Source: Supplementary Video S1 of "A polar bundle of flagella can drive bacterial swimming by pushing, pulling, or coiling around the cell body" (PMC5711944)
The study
The authors label the flagella of the soil bacterium Pseudomonas putida, which carries a tuft of several helical flagella at one cell pole, and use high-speed fluorescence microscopy to see how the flagella are arranged while cells swim.

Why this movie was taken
It is an example recording of a swimming cell close to the microscope cover slip. The strain is KT2440 FliC S267C, whose flagellin carries an added cysteine so that Alexa 488 maleimide dye binds the filaments; soft-agar spreading was like wild type. The dye often also marks the cell body, to a degree that varies between cells. Single greyscale panel, widefield fluorescence, 500 by 471 pixels. No clock, scale bar or labels are visible in the first and last frames; the frame rate and pixel size of this movie are not given. The file seems to hold about 387 distinct images, so many frames may be repeats. Several cells are in view, and which one is the intended example is not marked.

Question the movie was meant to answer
Where do the flagella lie relative to the cell body and the direction of travel, and what is the shape of the path near the glass?

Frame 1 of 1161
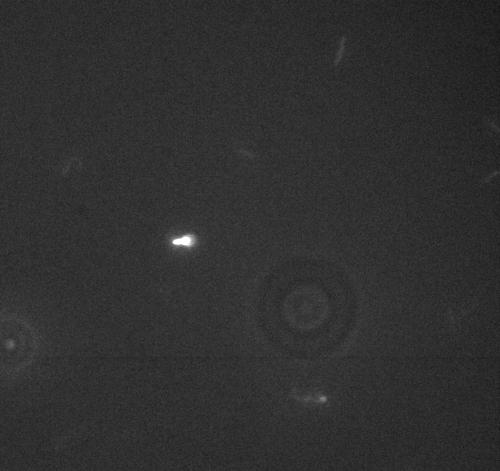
Pseudomonas putida swims by turning a tuft of helical flagella, all anchored at one cell pole. Each filament is a polymer of flagellin driven by a rotary motor that ion flow powers; here the added cysteine lets Alexa 488 mark the filaments, and in some cells the body too. From other work, a polar bundle can push the cell from behind, and reversing the motors can change how the bundle drives it. Because bundle and body turn in opposite senses, drag from nearby glass bends a swimmer's path into an arc, and in E. coli, a pusher, the direction of curving is known. The movie therefore asks where the tuft lies relative to the body and the heading, and which way the path curves.

At this moment one dimmer cell near the glass shows a compact bright spot with a faint, uneven streak extending from one side, plausibly a body or pole with its flagella, though which end leads cannot be told from a still. The brightest object is too saturated to separate body from filaments, and may be a heavily labelled cell or a clump. Thin, faint curved strands without visible bodies are probably shed filaments, while the ringed objects lie well out of focus, away from the focal plane. No swimming can be judged yet.

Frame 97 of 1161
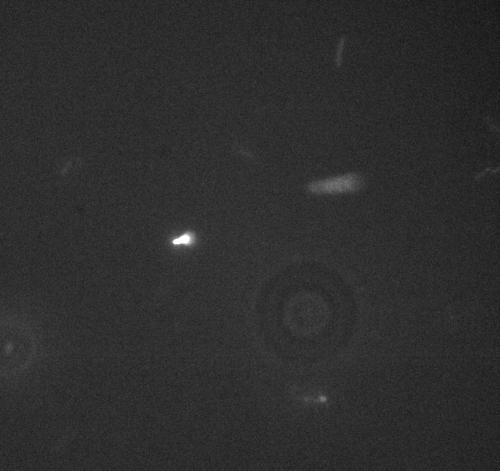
One cell is now swimming under flagellar power. It enters the field and crosses it steadily, covering somewhat less than its own length between successive looks, on a nearly straight course with at most a slight bend, too short a stretch to read a direction of surface curving. Diffusion could not carry a cell this persistently one way, and drift would have carried its neighbours too; they stay in place.

Its labelled outline lies along the direction of travel and is too long to be motion blur alone, so it may combine body and flagella, but the two are not resolved. First the leading end is broad and diffuse, then the leading end narrows as the trailing end spreads. The cell is probably wobbling as body and bundle counter-rotate, or tilting through focus, so I can't say whether the tuft pushes or pulls.

The saturated object and the dim spotted cell do not swim and are probably stuck. The thin strands only rock in place, as shed filaments jostled by Brownian motion would.

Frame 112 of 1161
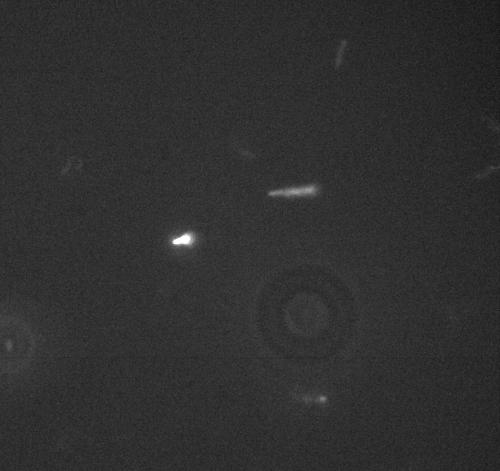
The swimmer keeps up one uninterrupted run, advancing about three quarters of its labelled length at a nearly even pace with no stop or reversal, so its motors probably keep turning in one sense. Its course stays almost straight, with no measurable surface arc.

Meanwhile the whole outline sharpens, the leading tip most of all, while the trailing end stays broader. This gradual, one-way change favours the earlier alternative of a cell tilted through focus over simple wobble: the front probably reaches the focal plane first as the cell comes level with it, perhaps nearing the glass.

Brightness along the labelled length becomes uneven as it sharpens, which could reflect helical turns of a bundle or patchy dye on the body. The fine leading tip would fit flagella ahead of the cell, but a focused body with a blurred bundle behind could look similar, so pushing and pulling remain unresolved. The stuck neighbours hold their places, so flow along the surface is not carrying it.

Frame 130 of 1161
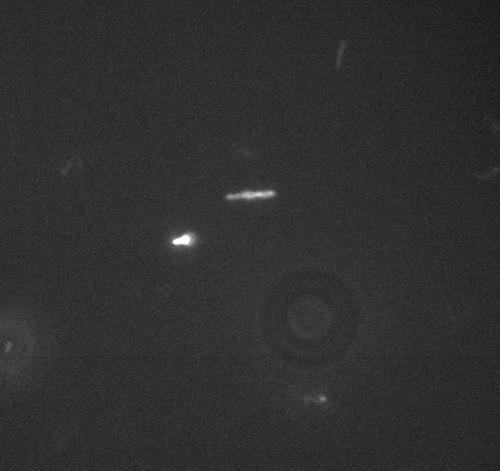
The swimmer has levelled out and keeps going on the same heading, covering one more labelled length at a steady pace with no stop or reversal. Its trailing end has sharpened to match the front, which supports the tilt-through-focus reading and fits a cell now running parallel to the glass, though its depth is not measured. The path still shows no clear arc, and the even advance gives no sign of a change in motor drive.

In focus, the rear two thirds of the label forms oblique, wavy bright ridges whose pattern changes as the cell advances, while the front third is narrower and dimmer. A rotating helical bundle behind a weakly labelled body would give this arrangement, so the first sharp view leans toward pushing. Filaments wound around the body, or patchy body dye on a rolling cell, remain possible until the difference between front and rear proves lasting.

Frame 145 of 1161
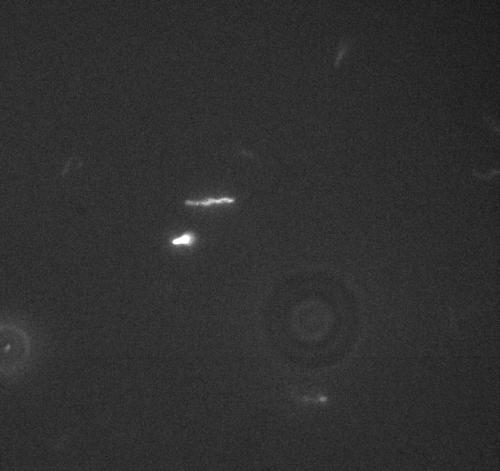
The swimmer's motors keep driving the same run: it advances a little over four fifths of its labelled length without a stop or reversal, its long axis close to its heading. It advances evenly, about 5 per cent of its labelled length per frame, so nothing suggests a change in motor speed. The path still shows no measurable arc.

Over the rear two thirds the label has sharpened into a narrow zigzag whose bends shift from look to look and repeat about every quarter of the labelled length. This looks like turning helical filaments projected flat, and weakens the patchy-body-dye alternative, because a stained rod would keep smooth, parallel sides. The front third stays straighter and dimmer, with an abrupt change in brightness where the zigzag begins.

The simplest reading is a weakly labelled body leading, with the bundle behind it pushing. Filaments wound around the body should give bright oblique segments along the body itself, which the front third does not show, though sparse filaments there cannot be excluded.

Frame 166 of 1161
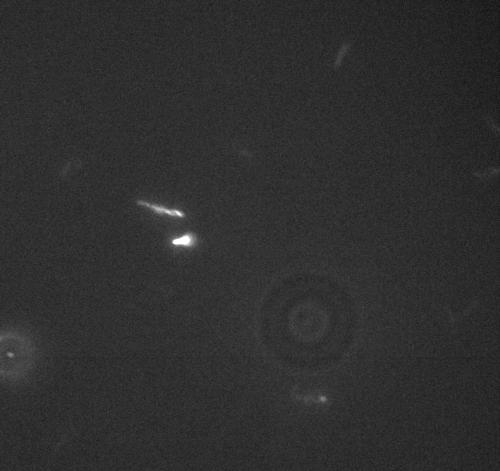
The swimmer begins to turn while its motors keep driving the same run. Over about one more labelled length, with no stop or reversal, its long axis swings steadily by nearly 20 degrees, the front veering to the cell's right (clockwise in this view), and its path bends the same way by a smaller angle. This one-way rotation is unlike back-and-forth wobble and is the first sign of an arc, as unequal drag near glass would produce. From other work, pushers with left-handed filaments circle clockwise near glass when viewed from the liquid side (PMC7834020), so a rightward bend would fit pushing if this view is from that side. The cell is also passing, and veering away from, the stuck saturated object, whose disturbance of the flow might contribute.

The axis now slants across the track, so the cell yaws ahead of its change in heading. The zigzag bends keep shifting in the rear two thirds, while the front third stays thin and about half as bright. This lasting difference again fits a weakly labelled body ahead of a pushing bundle.

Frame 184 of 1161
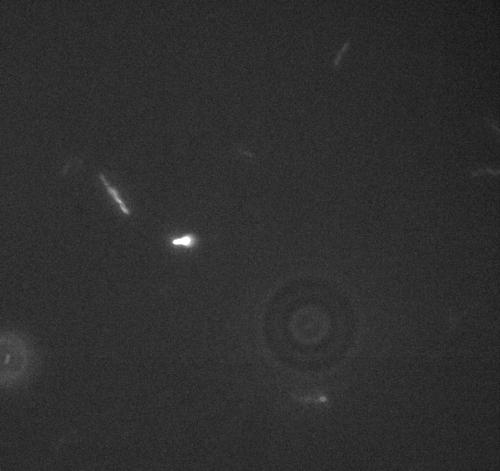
The swimmer now follows a clear arc, its motors still driving it forward with no stop or reversal. Over a little under one labelled length its long axis turns about another 35 degrees clockwise in this view, nearly twice the previous turn, and its heading follows more slowly, leaving the axis slanted about 20 degrees across the track. The turn stays one-way even as the distance to the saturated object grows, which weakens deflection by that object and favours drag from the glass. The arc's radius is about one and a half labelled lengths. Its tightening could mean the cell is now closer to the surface.

The labelled length stays constant, arguing against strong tilt out of the focal plane. Oblique bright segments still shift along the rear two thirds, behind a thin front third that stays about half as bright. This fits a turning bundle pushing a weakly labelled body; opposite drag on the body and the bundle rolling against the glass would then turn the cell as seen here.

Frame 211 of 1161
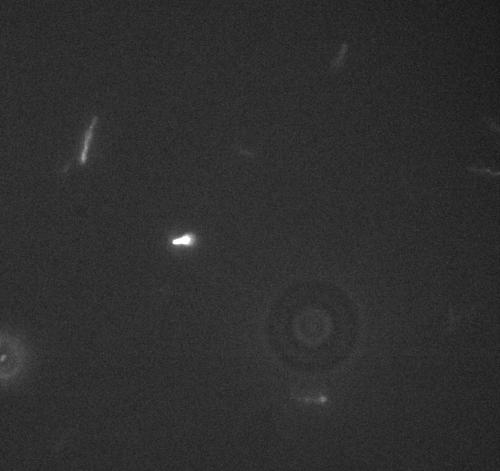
The swimmer settles into surface circling, its motors still driving one unbroken run. Over about 1.4 labelled lengths its long axis turns a little over 50 degrees clockwise in this view. Turn per distance travelled stays similar to the last interval, giving an arc of about one and a half labelled lengths in radius, so the earlier tightening has probably levelled off. A nearly constant curve is expected if counter-rotating filaments and body feel steady drag from the glass at a stable height. The turn persists as the saturated object recedes, further weakening deflection by it.

The heading now turns about as fast as the axis, which still points some 15 degrees inside the track. The labelled length stays constant, so the cell probably remains level. Rearward bright segments keep changing, briefly appearing doubled, which could be separate filaments of the tuft or opposite sides of a helix. They stay behind the dimmer front third, as a bundle pushing a weakly labelled body would.

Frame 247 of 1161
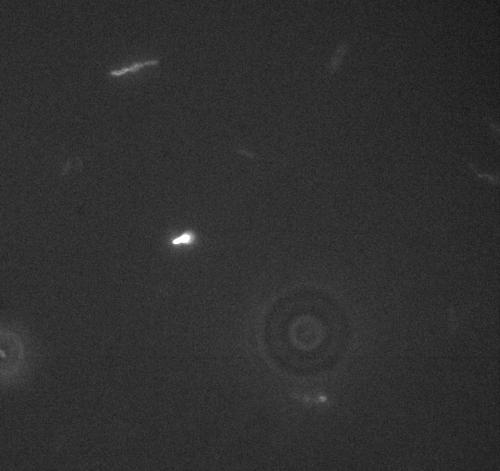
The swimmer continues its surface arc in the same unbroken run, its motors driving it another 1.8 labelled lengths or so at a fairly even pace. Its long axis turns nearly 60 degrees clockwise in this view, bringing it close to half a circle in all, and the heading follows with the axis still roughly 15 degrees inside the track.

The turn is uneven: quick at first, then slower, averaging a slightly wider arc of about 1.8 labelled lengths in radius. This weakens my suggestion of a nearly constant curve. Body wobble or small changes in height above the glass could cause it, although the constant labelled length still argues against strong tilt.

The filaments form a bright zigzag over the rear two thirds, ahead of which lies a thinner, dimmer third that swings slightly from side to side. The zigzag keeps shifting, as a turning bundle would, and the front third moves like a short body rocking against it, so pushing remains the best reading. The faint strand it passed stays behind, so flow along the surface is not carrying the cell.

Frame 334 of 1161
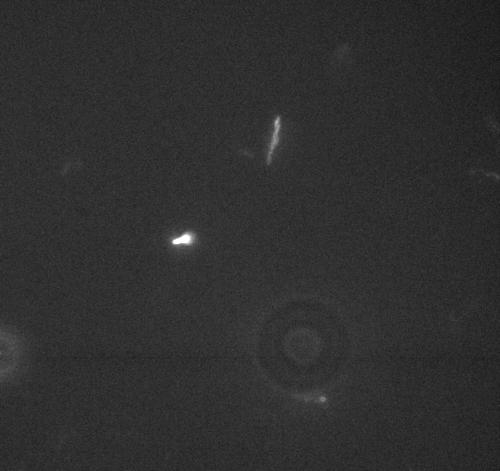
The swimmer keeps circling at the surface in one unbroken run, its motors driving it nearly four more labelled lengths. The long axis turns about 120 degrees clockwise in this view, making roughly four fifths of a circle since the turn began, although the loop has not closed. The turn is now steady, giving an arc of nearly 1.9 labelled lengths in radius, with the axis still about 15 to 20 degrees inside the track. The unevenness in my last note was therefore probably brief wobble around a sustained curve, not a lasting change in height.

The cell's pace eases from about 5 to about 4 per cent of its labelled length per frame by the end. Since the label does not shorten, this is a real slowing and not tilt, though its cause does not show.

The cell first stays far from the saturated object and then comes back nearer, yet its turning hardly changes, which strongly supports drag from the glass. The rear filaments keep shifting their zigzag behind the dimmer front third, where faint cross-bars sometimes appear. Patchy dye on a body or an occasional filament could give those; the bundle itself stays at the rear, so pushing remains favoured.

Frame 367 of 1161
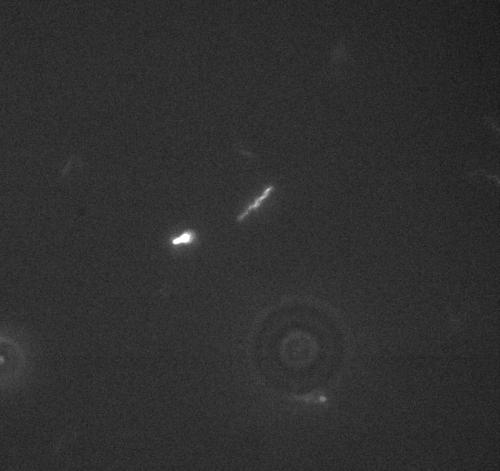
The swimmer keeps circling, its motors driving the same run another 1.4 labelled lengths or so at an even pace, though about a fifth slower than when it first levelled out. Its long axis turns about 32 degrees clockwise in this view, bringing the total close to nine tenths of a circle. Over this stretch the arc averages slightly wider, a little over two labelled lengths in radius, and the axis still points about 15 degrees inside the track. The difference is modest and could be wobble or a slightly greater distance from the glass.

The same clockwise turn that first carried the cell away from the saturated object now brings it round toward it. Deflection by that object would hardly do both, so drag from the glass remains the better explanation.

The filaments form a clear zigzag confined to the rear two thirds, while the front third changes between a thin line and faint beads. The boundary between them has not moved along the cell since it came into focus, which fits a bundle anchored at the rear pole of a weakly labelled body and pushing it.

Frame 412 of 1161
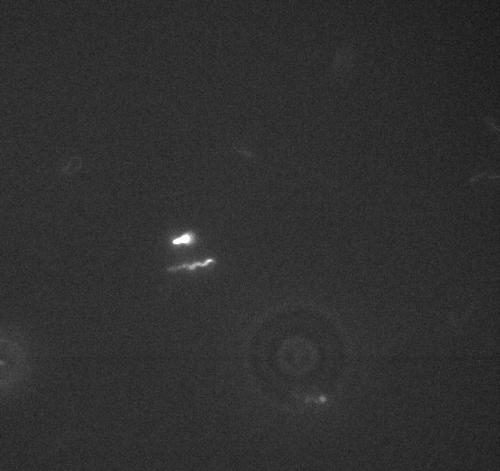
The swimmer's motors drive the same uninterrupted run past the stuck saturated object, covering about 1.8 labelled lengths. The path loosens first: the long axis turns only about 4 degrees over the first half length, then roughly 30 degrees, still clockwise in this view. The total is now close to a full circle. Even the later part has a radius of about two and a half labelled lengths, so circling is less steady than I suggested. Weaker drag from a slightly greater height, or wobble, could explain this, but constant labelled length gives no sign of strong tilt.

The cell now turns toward the object, having first veered away from it, so simple repulsion cannot explain the whole arc. Its flow disturbance could still contribute to the quickening turn here; glass drag remains the main candidate.

The rear filaments keep shifting their zigzag while the front third looks smoother and fainter. A weakly labelled body ahead of a pushing bundle remains the best reading, although sparse filaments at the front cannot be excluded.

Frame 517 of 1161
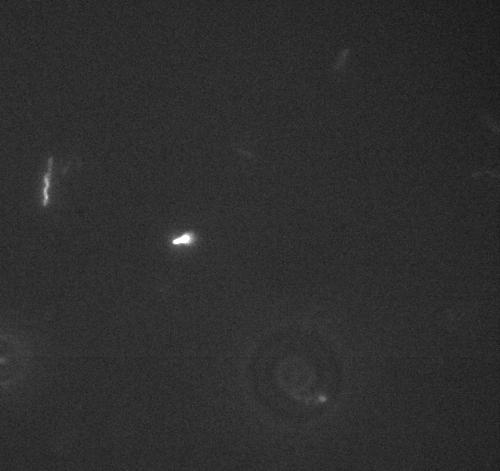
The swimmer's motors drive the same unbroken run through another four labelled lengths or so, and its long axis turns about 107 degrees clockwise in this view, making roughly one and a third turns in all. The average arc radius is a little over two labelled lengths, but turning is uneven: quick beside the saturated object, gentler while leaving it, sharpest about two lengths away, then gentler again. That later tightening cannot easily come from the object, so glass drag with wobble or small height changes fits better. Constant labelled length and an axis mostly about 15 degrees inside the track still suggest a level cell. Its pace is now about a quarter below that of its first level stretch.

The filaments form a shifting bright zigzag over the rear two thirds or so, while the front third stays straighter and only about half as bright, so consistently that the difference is lasting. A weakly labelled body ahead of a pushing bundle gives this. Bright filaments wound around the body, or a bundle leading it, should put the helical bends on or ahead of the body instead, so pushing is now well supported.

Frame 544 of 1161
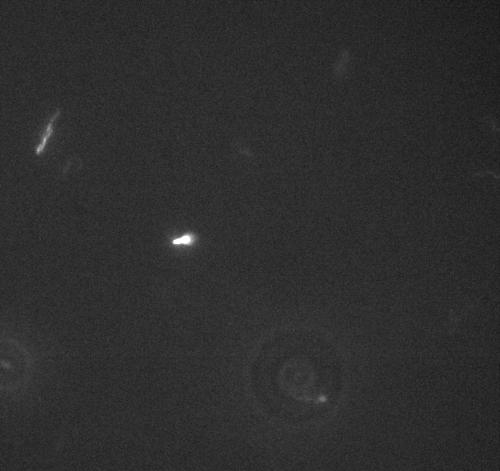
The swimmer's motors hold the same run at a slightly slower pace, and its surface arc loosens. Over one labelled length the long axis turns only about 16 degrees clockwise in this view, a radius a little over three labelled lengths, wider than the recent average. Most of that turn comes in the second half, with the front veering most clearly at the end. A small change in height above the glass, or wobble, could vary the curvature in this way. Constant labelled length still argues against strong tilt, and the axis again averages about 15 degrees inside the track.

The filaments keep shifting their zigzag in the rear two thirds, while the faint front third briefly breaks into beads. Patchy dye on the body could give these, so they do not by themselves place filaments there; the bright zigzag still stops where the dim part begins, as expected of a bundle pushing from the rear pole. The swimmer passes a curled strand, probably a shed filament, without visibly dragging it along.

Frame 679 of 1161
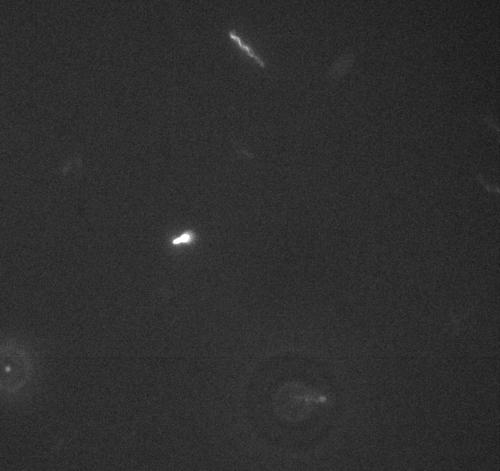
The swimmer sustains its surface arc in the same unbroken run, its motors driving it about five more labelled lengths. Its long axis turns about 110 degrees clockwise in this view, roughly one and two thirds turns in all. The arc averages about 2.6 labelled lengths in radius, tightest at the start and end and gentler between, and the axis still points about 15 degrees inside the track. The saturated object now stays more than three labelled lengths away, so it is not needed to maintain the turn. Glass drag is the better explanation, with wobble or small height changes probably altering its strength.

The cell slows clearly near the end: it advances about 4 per cent of its labelled length per frame for most of the stretch, but only about 3 per cent by the last part, with no shortening of the label. Weaker motor drive or more drag could do this, and neither can be read directly.

The filaments keep their shifting zigzag over the rear two thirds, and sometimes part into two strands there. The front third stays straight and dim throughout, so a weakly labelled body pushed by the bundle remains the best reading.

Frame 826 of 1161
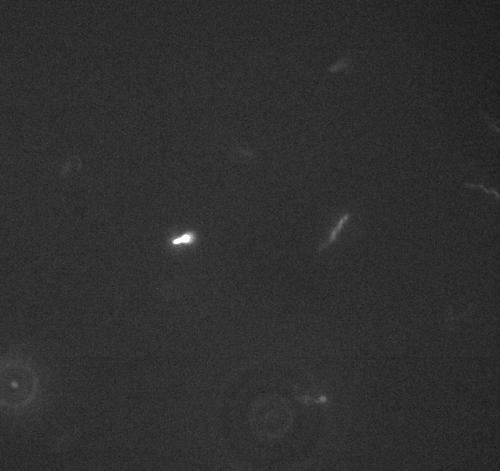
The swimmer's motors hold one unbroken run for another 4.5 labelled lengths or so, and its surface arc tightens again. The long axis turns about 80 degrees clockwise in this view, roughly 1.9 turns in all. It turns little over the first third, then at a radius near two and a half labelled lengths. The saturated object stays at least three lengths away, so changing glass drag, through small height changes or wobble, remains the likely cause. The pace now averages about 3 per cent of the labelled length per frame, little more than half that of the first level stretch.

As the arc tightens, the front third fades and by the end the whole cell has lost about half its light. The label does not broaden as it did when the cell first came in blurred, and its total light was nearly kept then, so leaving focus explains this poorly. Uneven illumination is more likely, and the faint front here says little about how much dye it carries.

A strand the cell does not touch now shows a regular wave, supporting my reading of it as a shed helical flagellum.

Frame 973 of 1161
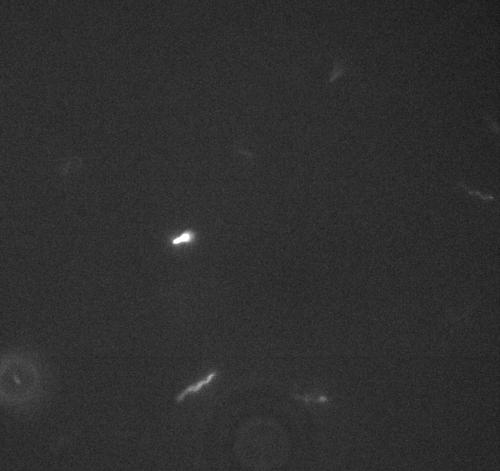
The swimmer's motors hold the same unbroken run for another 4.4 labelled lengths or so, at a pace close to that of the last stretch, but its arc nearly opens out. The long axis turns only about 15 degrees clockwise in this view, mostly early, leaving just under two turns in all, and by the end it lies almost along the heading instead of 15 degrees inside it. Weaker drag from the glass, as the cell begins to rise, would loosen both the turn and the slant, but its height is not measured.

The cell dims further, to about a quarter of its usual light, and then recovers fully, which rules out bleaching. The label stays as narrow as before, and front, middle and rear each dim in turn as they pass much the same place. A locally dim patch of illumination therefore fits better than a focus excursion, and the cell probably stays level through it.

With brightness back, the zigzag again shifts over the rear two thirds behind the straighter, dimmer front third, so the bundle still appears to push a weakly labelled body.

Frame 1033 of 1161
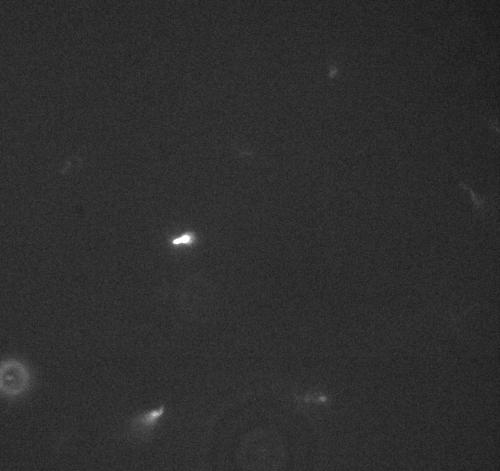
The swimmer stops running parallel to the glass and pitches out of the focal plane, front first, probably heading into the bulk fluid. It first advances about one labelled length almost straight along its axis, with no measurable turn. Its sideways advance then falls to about two fifths, while the visible label shortens only to about three quarters and the front spreads into haze. Total light is kept, as defocus requires. Tilt accounts for part of the lost advance, but the drop exceeds the shortening, so the cell has probably slowed as well. No reversal is seen. A nearby wall would leave little room to pitch this steeply toward it, so the straightening may mark release from surface drag before departure.

The rear stays sharp, and its hooked tip and bright patches keep changing from look to look, so the filaments there probably still rotate. The part that leaves focus first is the dim front, the presumed body, with the bundle following.

At the edge of view, another cell's ring shrinks and brightens and its centre mark reorients, as it probably approaches focus.

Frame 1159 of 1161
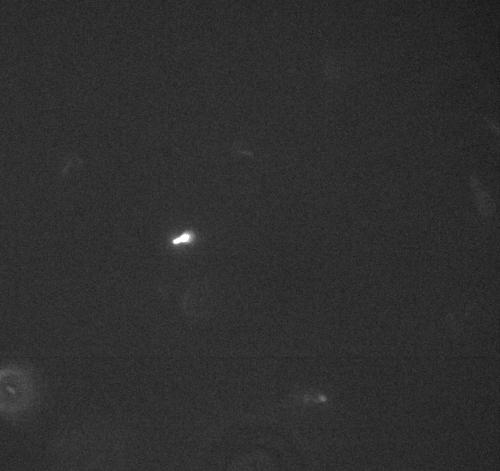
The swimmer ends its long surface run by leaving the focal plane, probably for the bulk fluid. The saturated object and dim spotted cell stay sharp throughout, so the focus itself did not shift. If they are stuck to the glass, a cell blurring away from their plane has little option but to move into the liquid.

Before it goes, its bundle probably comes apart for a moment. While sideways advance stays at its lowest, about a quarter to a third of the earlier pace, the rear opens into several separate strands that sweep apart, clearest as a pair with free ends, and then gathers into a compact spot. Filaments splaying as motors stop or lose step would do this, and a stop fits the slow advance. A tight helix seen end-on should look like a ring or disc, so it explains the separate strands less well, but a steep tilt contributes to the view.

After the spot forms, the cell moves on along its old heading, about one labelled length in all, with no reversal visible, while the label spreads and fades inside the field.

The ringed cell's ring widens and dims again after its earlier approach, so its height probably fluctuates.

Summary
*Pseudomonas putida* swims by rotating a polar tuft of helical flagella, while its body counter-rotates. From other work, drag from nearby glass turns that counter-rotation into a curved path. Here one cell enters by frame 97, tilted through focus, and levels out by frame 130. Its label resolves into a bright, shifting zigzag over the rear two thirds, clear by frame 145, behind a straighter front third about half as bright. The zigzag is best explained by turning filaments, and the front by a weakly labelled body. The path starts nearly straight, then bends clockwise in this view from about frame 166. The cell completes nearly two turns by frame 826, in unclosed loops of varying curvature, and slows to little more than half its early pace. Over more than 30 labelled lengths it shows no stop or reversal, so its motors probably kept one sense of rotation. The path straightens by frame 973. From about frame 1000 the cell pitches up front first and slows; near frames 1065–1085 its bundle probably opens briefly, and by 1159 it has left the focal plane, probably into the liquid. Two other objects stay in place and are probably stuck to the glass. No clock is given, so absolute speeds are unknown.

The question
Answered, with one inference. The flagella trail: the zigzag bundle lies behind the dim, straight front third, and the boundary between them keeps its place along the cell from frame 145 to 973. This is pushing, with the body identified by its straightness and weak label, not by a separate stain. Winding around the body or a bundle in front would put the bends elsewhere. The authors' description of this recording also calls the cell a pusher.

The path is a long clockwise arc in this view, toward the cell's right, with a radius mostly about 1.5 to 3 labelled lengths, then nearly straight (frames 166–826, then 973). The arc persists far from the saturated object, so drag from the glass is the likely cause. In *Helicobacter pylori*, pushers with left-handed filaments circle clockwise near glass seen from the liquid, and pullers the other way (PMC7834020). In the same study as this movie, another pusher also curves right and a puller curves left.

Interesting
1. The cell slows from about 5 to about 3 per cent of its labelled length per frame between frames 145 and 973, at nearly constant labelled length, while its arc tends to widen. Rising from the glass should loosen the arc but not slow the cell, so weakening motor drive, perhaps from light damage, may add to it. I am fairly sure of the slowing, not the cause. Recording cells at several light doses, with height tracked, would test it.

2. The cell's axis points about 10 to 20 degrees inside its track through most of the circling, then aligns with it when the path straightens, before the cell leaves focus (frames 826–1033). This could be a steady yaw from opposite surface forces on body and bundle, released as the cell rises, or an off-axis bundle. I am fairly sure of the angle, not the cause. Two-colour body and flagella imaging, near and far from glass, would separate these.

3. Two ringed, out-of-focus objects shift slowly the same way by different amounts (frames 1–1159), while surface objects stay put. Slow drift away from the glass is possible, though it cannot explain the swimmer's loops. They may be non-motile cells carried by fluid. Confidence is low; tracer beads at several heights would test it.

